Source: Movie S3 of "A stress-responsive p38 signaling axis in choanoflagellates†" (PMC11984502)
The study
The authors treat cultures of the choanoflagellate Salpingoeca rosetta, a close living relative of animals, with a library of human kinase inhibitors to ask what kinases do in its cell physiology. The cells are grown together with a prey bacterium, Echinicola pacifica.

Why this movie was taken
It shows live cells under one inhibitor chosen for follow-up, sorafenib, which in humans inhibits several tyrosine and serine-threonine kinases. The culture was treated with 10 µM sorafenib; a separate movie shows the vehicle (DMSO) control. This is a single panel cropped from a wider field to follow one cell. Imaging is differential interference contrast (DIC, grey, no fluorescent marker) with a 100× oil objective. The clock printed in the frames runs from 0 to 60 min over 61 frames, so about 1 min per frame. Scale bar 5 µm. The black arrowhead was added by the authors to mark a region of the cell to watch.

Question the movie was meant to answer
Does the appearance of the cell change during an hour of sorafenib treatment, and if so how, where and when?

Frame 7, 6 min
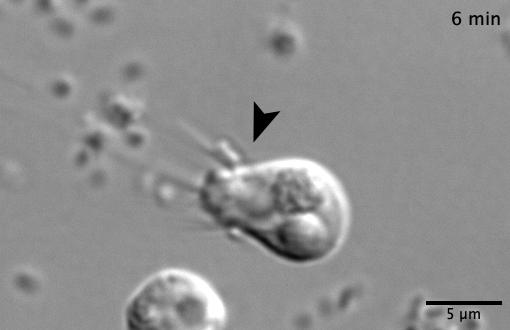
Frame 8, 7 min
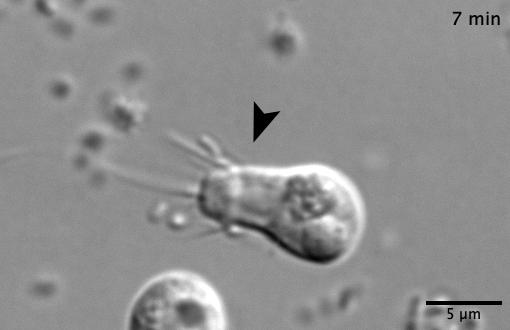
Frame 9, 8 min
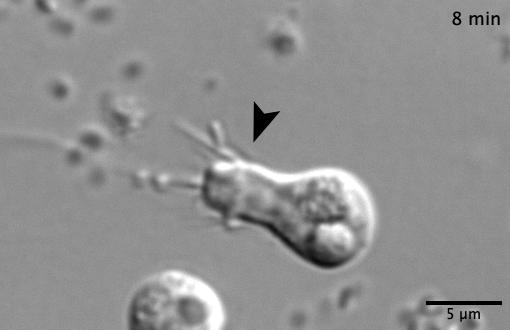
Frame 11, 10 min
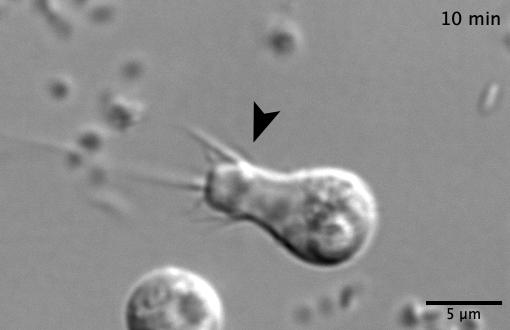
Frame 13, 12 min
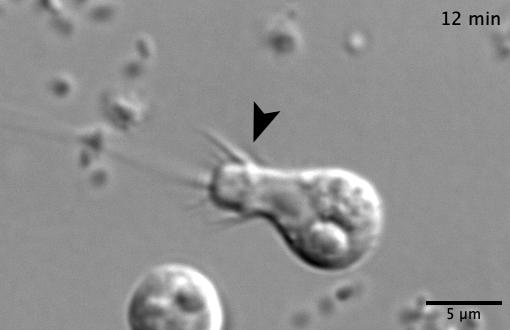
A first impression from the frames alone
The collar's apparent attachment ring sits 2.5-3 µm behind the cell apex, with a dome bearing the flagellum pushed through it. Seen: at 7-15 min microvilli leave both flanks at a pale transverse band. A blunt, square-shouldered dome extends beyond it, with the probable flagellum and a few short fine lines at its tip. The step softens by 18-20 min and is gone by 28 min, when fine lines fan from the apical face as well as the shoulder. Known: choanoflagellate microvilli normally ring the flagellum at the apical pole. Inference: the apical membrane may herniate through a stiff ring, or the ring may slide basally. The short lines at the tip could mean the collar splits into two tiers, with some microvilli carried forward on the dome. Separating the collar ring from the flagellar base without losing either would be an unusual mechanical state, and the arrowhead lies close to this region.

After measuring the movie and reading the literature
Drugged cell bulges forward through its collar ring
In a culture filmed under the drug sorafenib, the tip of this single-celled animal relative stands out for about ten minutes as a blunt 2-3 micrometre dome carrying the flagellum, with the ring of side tentacles left behind it; 7 of 16 cells looked at had a similar capped tip, and 3 of those 16 showed all parts clearly, but that the drug causes it was not tested.

What could not be tested comes first. There is no matched control movie, no frame known to precede the drug, and no label for actin, membrane or basal body. Whether sorafenib causes this shape, and how it forms, stay open.

A choanoflagellate normally carries its flagellum inside a ring of microvilli at one pole. In the main cell, bacteria leave the collar at 4-6 min and the cell draws out into a flask. A square-shouldered dome then stands beyond the place where the lateral microvilli leave the flanks, with a flagellum-like filament at its tip. The dark rim and a bright transverse band lie 1.8 µm apart at 6 min, 3.0 at 12-14 and 2.4 at 19; at 11-16 min this hardly depends on the axis chosen. The band is narrow and level with both microvillar bases, so tilt or overlap would not explain it.

Of 16 cells zoomed in the parent field, 7 have a capped or stepped tip, 5 have microvilli or bacteria at the step, and 3 also have a clear filament at the tip. Nine are absent, ambiguous or out of focus. The other cells' caps are shorter, about 1.7-2.4 µm where usable. This is one experiment, counted by eye.

Several results go against the stronger reading. Some cells had a short neck in the first frames. The upper microvilli still join 1.5-2 µm behind the tip at 24-28 min, so the ring is not shown to return. Between 7 and 13 min the band moved back about 0.4 µm and the tip forward about 0.5 µm relative to the cell's rear, so hernia and ring sliding cannot be told apart. The short tip lines are too fine to support a two-tier collar.

I favour an apical protrusion through a persisting collar base. The main rival is a stretched normal neck. DMSO cells show a blunt tip and no such dome, but few were in view. Confinement blebs, the nearest published state, go in all directions. Prey engulfment is briefer and smaller.

The source paper reports elongation, deformation and filopodia; its five figures and the supplement captions read do not show or describe the dome. I found no match in the open papers searched. Labelled ring, membrane and basal body, with a DMSO movie on the same optics, would decide it.

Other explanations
(1) A stretched form of a normal short apical neck or convex collar floor, exposed as bacteria leave at 4-6 min: 25%. For: some S2 cells have a short pale neck at 0-2 min, other cells' caps are shorter, about 2 µm, and DMSO cells have a blunt tip. Against: spacing in the main cell rises from 1.8 to 3.0 µm then falls, and no comparable dome was seen with DMSO. (2) Confinement- or slide-induced blebbing: 10%. For: known in S. rosetta, with flagellum and microvilli kept at first. Against: published blebs are dynamic and extend in all directions; this is one polar structure for over 10 min. Slide gap is unknown. (3) Phagocytic cup, fused microvilli or collar skirt: 4%; published engulfment takes about 20 s and lies within about 0.7 µm of the collar base. (4) Tilt, overlap, focus or splice artefact: 1%, by narrow band, level microvillar bases, no repeated frames and other orientations in S2.

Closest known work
NEAREST: PMC7895527 (opened by passages). Same: S. rosetta, reversible shape change, flagellum and microvilli kept at first. Differs: confinement is the trigger and blebs go in all directions. LEFT AS NEW: a single polar dome bearing the flagellum beyond the lateral microvillar bases, in a sorafenib-treated culture. Others: PMC11984502 (source, passages): elongation and filopodia only. PMC4012994 (passages): engulfment on the collar and a skirt outside its base; smaller and briefer. PMC4855756 (passages): normal flagellum surrounded by collar; no dome. PMC6481868 and PMC6803389 (passages): normal collar architecture, carrot- and chili-shaped cells, pseudopods; no ring-flagellum separation in the passages. PMC7616088 (abstract only): collar geometry change in Choanoeca flexa.

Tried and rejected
Whole-cell mask width profiles were contaminated by microvilli and bacteria; only approximate length and rear position are used. Band picks at 5, 8-10, 17 and after 20 min were rejected on sight. In the S2 landmark test about half of the hand-set points missed the cell edge or the step and were discarded, so no average is given. Pure basal sliding of the ring was tested and not established. S3 reduced to about S4's pixel size, and later also to a similar contrast, still shows dome and step, so resolution alone would not hide one; S4's focus and bound bacteria still could. Literature searches on collar inversion, apical constriction, drug effects, collar displacement, mating, cytoskeleton and neck extension gave no match.

